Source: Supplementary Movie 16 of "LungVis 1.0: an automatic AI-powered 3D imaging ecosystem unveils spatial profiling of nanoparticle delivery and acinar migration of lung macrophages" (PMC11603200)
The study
The authors deliver fluorescent melamine resin nanoparticles (about 0.47 µm) to mouse lungs as liquid or aerosol, map where they land and later lie, and ask what part lung macrophages play in their fate.

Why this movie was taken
It is the live-imaging part. An anaesthetised, ventilated mouse (probably wild-type C57BL/6) is filmed by epifluorescence through a suction window in the chest wall, with a 20x water-dipping objective. Phagocytes were labelled with PKH26 dye, given into the airways at least 5 days earlier; this is presumably green, and nanoparticles presumably magenta. The movie probably shows a lung just after aerosol delivery, but a lung 24 h after liquid instillation is possible. Single panel; coloured dots and lines are tracking overlays, not fluorescence. Clock is h:min:s, from 00:00:00 to 01:00:30, about 30 s per frame. Scale bar 20 µm.

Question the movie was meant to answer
How do labelled macrophages behave in the living lung over about an hour, do they change position or shape, and how do they relate to the nanoparticles?

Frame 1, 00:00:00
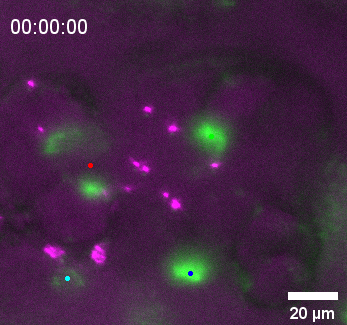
These are air sacs just beneath the lung surface, where thin alveolar walls, faintly outlined here as dark curves, surround air spaces patrolled by alveolar macrophages. In healthy lungs these resident phagocytes sit on the thin liquid lining of the epithelium, crawl over it, and engulf inhaled particles that surfactant and cilia cannot clear from this depth. PKH26, a membrane dye given into the airways days earlier, is taken up mainly by such phagocytes, so the labelled cells are probably alveolar macrophages, though the dye alone does not prove it.

At the start, a few labelled cells roughly 10 to 20 µm across lie scattered among the alveoli. Most are rounded, but one is drawn out into a crescent, as if spread along a wall, and another is only faintly labelled, with less dye or lying deeper. Most nanoparticle spots lie away from labelled cells. The spots exceed one 0.47 µm particle, so many are probably clusters, blur allowing. Two larger, granular ones near the faint cell could be deposits or the load of an unlabelled phagocyte. Two labelled cells have particles at their edges, but overlap in a widefield image cannot distinguish contact from uptake. The hour ahead tests whether the macrophages move, reshape and reach the particles.

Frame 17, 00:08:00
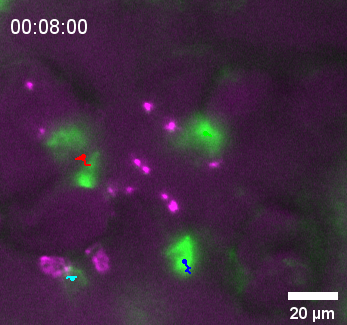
The labelled phagocytes are crawling and remodelling their shape, as expected of living cells driving actin protrusions over the alveolar surface. The brightest cell, next to no particles, turned from a flat oval into an upright wedge, mostly after about 4 min, and its centre shifted roughly 6 µm. The small cell below the crescent contracted, then sent an arm toward that neighbour, while the crescent itself broadened into a patch. Isolated particle spots in the middle barely shifted, so tissue drift cannot explain this.

The small cell left behind the particle at its edge, arguing against that spot having been ingested. There is no clear sign yet that cells steer toward particles.

Tissue is moving near the faint cell: the air space beside it widened, probably as its inflation changed, and its wall pushed the nearer granular deposit about 6 µm along. Movement of the faint cell here cannot be taken as crawling. The deposits opened into rings up to about 10 µm across while the isolated spots stayed sharp. Particles packed around an unlabelled nucleus could look like this, but local tissue tilting out of focus is the simpler reading.

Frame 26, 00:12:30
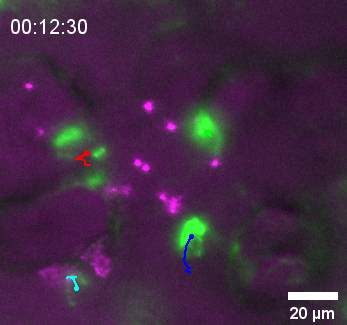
The brightest macrophage has switched from reshaping on the spot to directed crawling, covering about 10 µm in 4.5 min. It moves in steps: a surge of roughly 4 µm in the first minute, a pause until about 11 min, then a second advance. By the end it has a bright, broad front and a dim, hollowed rear, as expected if actin pushes the front while the rear retracts. Its front now lies a few micrometres from a particle cluster, but one approach cannot separate chemotaxis from chance.

That cluster became a granular patch before the macrophage reached it, while the nearby particle pair stayed compact. The ring-like deposits also widened into lacy patches, but their peaks dimmed far more than their total signal and they still moved with the shifting alveolar wall. Both changes fit clusters at a different depth slipping out of focus; unlabelled phagocytes spreading their load remain possible but are not needed.

The small cell's arm now appears as a separate spot, perhaps joined by a thin or out-of-focus bridge. The track there falls between labelled parts, so it is a poor measure of migration.

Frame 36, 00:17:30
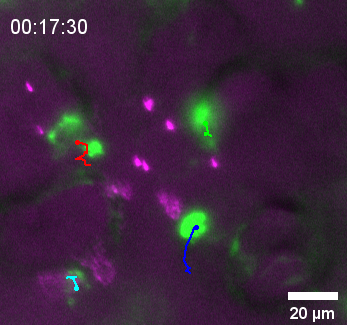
The small phagocyte has relocated by pulling its body into the arm it sent out earlier. At the start its label sat in two spots; a faint strand then joined them, and by about 14 min the lower spot had drained into the upper, roughly 12 µm away. That supports a thin bridge in one cell rather than a shed fragment. It then rounded up beside the crescent cell, which hollowed into an arch, and the track now falls between the two.

The brightest macrophage completed its step: its dim rear retracted within about 2 min, and it then stayed compact, touching or nearly touching the particle patch. It took up no visible particles, so arrival has not meant engulfment so far. The cell above drew its body about 4 µm away from the particle near its tail, so steering toward particles is not general.

The patch stayed in place and alternated between granular and hazy as tissue motion smeared isolated particles, so its texture says little about any cell holding it.

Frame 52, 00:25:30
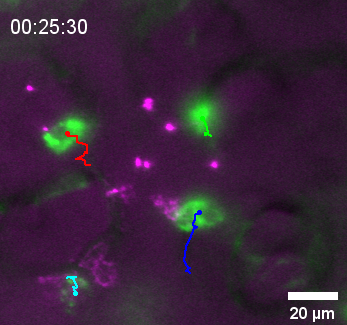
The brightest macrophage has switched from compact to spread, flattening against the surface beside the particle patch. It held still until about 20 min, then within 3 to 4 min widened from roughly 12 to 20 µm, dimming and showing dark interior areas, as expected if its dye thinned out around a nucleus or vacuoles. Most of the spreading was away from the patch, but its near edge now overlaps it. Early uptake is possible, though widefield cannot separate that from stacking.

The small labelled body flattened and merged into the arch within about 2.5 min, leaving one C-shaped outline. I had called them two cells; they may be lobes of one, although close overlap or engulfment remains possible. The particle at this outline's edge crept about 2 µm inward while its neighbour stayed put, the best hint so far that a macrophage is pulling on a particle.

The upper cell withdrew its tail late, leaving the particle there behind, so that one was probably not attached.

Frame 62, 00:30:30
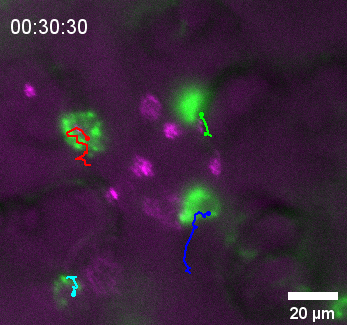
The macrophage on the left, which had merged into a C, has crawled toward the particle field and apparently carried a particle with it. It rounded up first, pushed out a broad front from about 28 min, then spread into a disc roughly 17 µm wide, its centre advancing about 9 µm by 30:00. The particle at its rear edge began moving by about 26:30 and travelled roughly 12 µm by 30:00, while the free particles nearby stayed put. This strengthens the case for attachment or uptake; a faint signal now within the outline is probably the same particle, though overlap remains possible.

The disc behaves as one unit, favouring lobes of one cell. Its bright spots could be dye in endosomes, but a focus shift at 30:30 also sharpens them and turns one compact particle spot into a ring.

The macrophage beside the patch contracted again within a minute and lost its overlap, so last interval's possible uptake now looks less likely. The upper cell crept only about 2 µm; at 30:30 all labelled cells and the faint tissue walls jumped together by about 3 µm relative to the particles, which is an imaging offset, not crawling.

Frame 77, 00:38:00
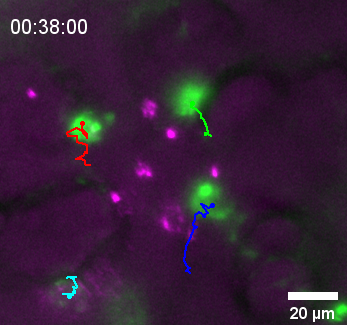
The macrophage on the left has contracted while keeping its particle, the strongest sign of uptake so far. Its disc stretched until about 33 min, then the rear withdrew and the body shortened into a rounded cell about 13 µm wide, with a small lobe pushed toward the particle field. Throughout, particle signal stayed inside the shifting outline, ending as an apparent overlap with bright label near that lobe. A phagosome carried by cell flow would do this, although a particle stuck on the surface would too.

The macrophage beside the patch pulled in its touching lobe by about 34 min and gathered away from it. The patch now looks like a ring that moved only with the tissue, which fits the original cluster out of focus. A separate bright spot at its edge, however, moved about 6 µm between 36:00 and 38:00 while free particles stayed put and no labelled cell lay over it. An unlabelled phagocyte could be carrying it; flow in the lining fluid is the alternative.

Particle signal now also overlaps the faint cell as the adjoining ring blurs, possibly through stacking. A hazy labelled cell has become clearer nearby, probably nearing the focal plane.

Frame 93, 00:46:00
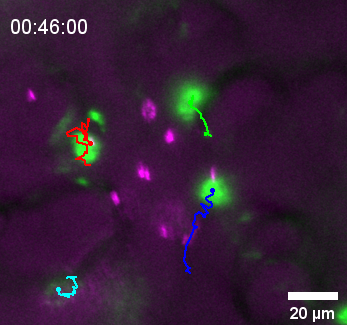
The macrophage on the left has handled its particle with a long reach and pull-back. It moved about 3 µm forward until 40:30, and as it did so the particle slipped outside the bright body between 39:30 and 40:00. The particle then travelled roughly 6 µm outward with the extending arm, while the body began to reverse. By 42:00 it lay cupped beneath the arched arm; over the next 2.5 min it came about 11 µm back to the body's edge as the arm shrank to a separate-looking spot. Free particles barely moved, so this cell is almost certainly moving it. A surface-bound particle riding out on a protrusion and back on inward actin flow fits, as does a phagosome within a thin, dye-poor sheet. Its exit from the labelled outline weakens my earlier case for completed uptake.

The brightest macrophage retracted its tail by about 42:00, rounded up and crept away from the ring-like patch. Its edge now meets another particle that has stayed in place, so contact is likely but uptake unproven.

The ring and the deposits by the faint cell have blurred, probably through focus, so their fate is unclear. The upper macrophage stayed put, changing little.

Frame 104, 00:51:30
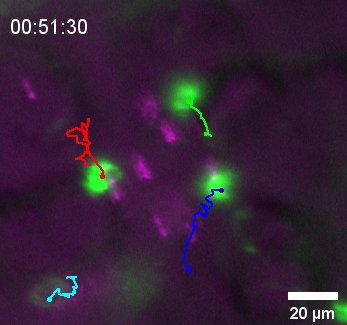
The macrophage on the left has crawled about 14 µm by pouring its body into a new front, as it did around 14 min. A small labelled outpost on the side opposite its last reach grew from about 46:00 and held about half of the bright label by 48:00, while the old arm drew in. After 49:30 the remaining body drained across within a minute, leaving a rounded cell. This fits a protrusion anchoring first, then actomyosin contraction pulling the rear forward.

Its particle came along, about 8 µm before 49:30 and another 8 µm in that last minute, ending inside the outline, while free particles stayed put apart from tissue-motion smear. Firm attachment is now very likely; a dim pocket beside it could be a phagosome, though a fold or cup would look similar. The cell also now touches a previously free particle, but chemotaxis remains unproven.

The brightest macrophage stayed beside its stationary particle with somewhat more overlap, which is not yet evidence of uptake. The upper macrophage barely changed. The faint cell probably shifted a few micrometres, but its outline is blurred.

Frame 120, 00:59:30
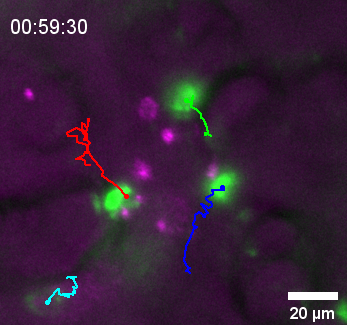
The macrophage on the left has crawled another 10 µm or so into the particle field and now appears to be moving two particles. It paused until about 53:00, advanced about 4 µm by 55:30 while sending thin, dye-poor lobes over the particles and leaving a small trailing piece, then surged about 5 µm after 58:00 as its bright body caught up. Its original particle rode forward in the dim front. The particle it had newly touched moved in step with both advances, by roughly 5 µm between 53:00 and 55:30 and about 3 µm in the later surge, while free particles held position. Two matched moves make a second capture likely. Both particles still lie in or beside thin lobes, so engulfment remains unproven.

The brightest macrophage stayed put, its particle still at its edge with less overlap, which weakens uptake there. The upper macrophage barely changed, and the faint cell crept slightly.

The granular ring beside the upper macrophage, about 8 µm wide, stays where a compact spot lay earlier, before the focus shift. It is therefore best read as that spot out of focus, not as a particle-loaded cell.

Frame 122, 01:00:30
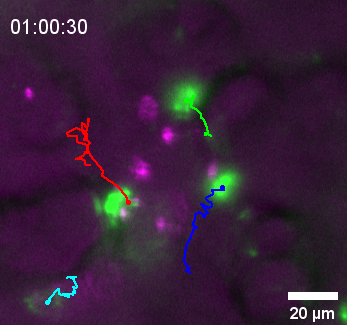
The macrophage on the left is drawing its two particles along and into its labelled outline, which fits a second capture. Its body crept about 1.5 µm further while the newer particle moved roughly 2 µm with it; free particles shifted less than 1 µm, apart from brief motion smear at 01:00:00. Both particles now overlap PKH26 signal, as expected if membrane is wrapping them or actin flow is pulling them inward. Sealed phagosomes remain unproven, because label above or below would look the same.

The other macrophages barely changed, and the brightest one still has its particle at its edge.

Over the hour, three tracked phagocytes ended roughly 18 to 36 µm from where they started, crawling in bursts and pauses. The faint cell ended about 13 µm away, but much of that followed the shifting wall and deposits beside it. Only the left cell clearly moved particles. Others passed or left particles nearby, so the movie supports patrolling with contact-dependent capture more than general chemotaxis. In other work, alveolar macrophages sped up after nanoparticle inhalation and were filmed crawling toward particles and engulfing them (PMC12594175), so attraction stays open.

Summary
Alveolar macrophages keep the deep lung clear by crawling over the thin liquid lining of the air sacs and capturing what they meet. Here the PKH26-labelled phagocytes, probably such macrophages, moved in bursts and pauses. The brightest cell crawled about 10 µm between 8:00 and 12:30, paused beside a particle cluster, spread and contracted between 20:00 and 30:30, and later settled beside another particle. The left cell moved by sending out a protrusion, then transferring its body into it, at about 14:00 and 49:30. From about 26:30 it also carried a particle. That particle slipped outside its bright body at about 40:00, rode outward about 6 µm with an arm, and from 42:00 was drawn back about 11 µm in 2.5 min. From about 53:00 the cell probably moved a second. Actin-driven protrusion and actomyosin contraction would explain this, though neither was imaged. The upper cell shifted mostly before about 30:00. The faint cell's shift largely followed a moving alveolar wall. Most isolated particles moved only with the tissue, by about 3–4 µm.

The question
The movie answers this partly. It clearly shows that labelled macrophages change position and shape: three tracked cells ended roughly 18 to 36 µm from their starts, in different directions and much further than nearby particles (compare 00:00:00, 00:30:00 and 01:00:30). At 30:30 the labelled cells and tissue walls jumped together by about 3 µm relative to the particles, an imaging offset that makes fine overlap before and after hard to compare. The relation to nanoparticles is less settled. The left cell almost certainly attached to and moved one particle (26:30–30:00, 39:30–44:30, 46:00–50:30), and very probably a second, which followed two separate advances (53:00–55:30, 58:00–59:30). Sealed uptake is unproven, because widefield overlap cannot separate inside from above or below. Other cells left particles behind, so general chemotaxis is not supported, but four cells without a particle-free control cannot exclude it. In other work, inhaled nanoparticles increased alveolar macrophage speed, and cells were filmed crawling toward particles and engulfing them (PMC12594175).

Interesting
First, the left cell handled one particle for about half an hour without clear engulfment, carrying it out on a protrusion and drawing it back at about 5 µm/min. This could mean surface capture on actin flow precedes slow uptake. I am confident of the transport, not the mechanism. Confocal imaging with an actin reporter, plus particles carrying a pH-sensitive dye, would time phagosome closure and acidification.

Second, the brightest cell sat against a particle from about 46:00 without moving it. Macrophages may differ in uptake capacity, or particles in surfactant-protein coating; a depth gap is equally possible. Three-dimensional imaging with coated and uncoated particles would test this.

Third, a particle spot moved about 6 µm between 36:00 and 38:00 with no labelled cell over it, while free particles stayed still. An unlabelled phagocyte could have carried it, or lining fluid could have flowed; my confidence in either is low. The granular rings are not good evidence for such cells: one replaced a compact spot in the same place, with similar total signal, as focus shifted at 30:30. Focal stacks with a macrophage reporter or SiglecF/CD11c staining would decide.

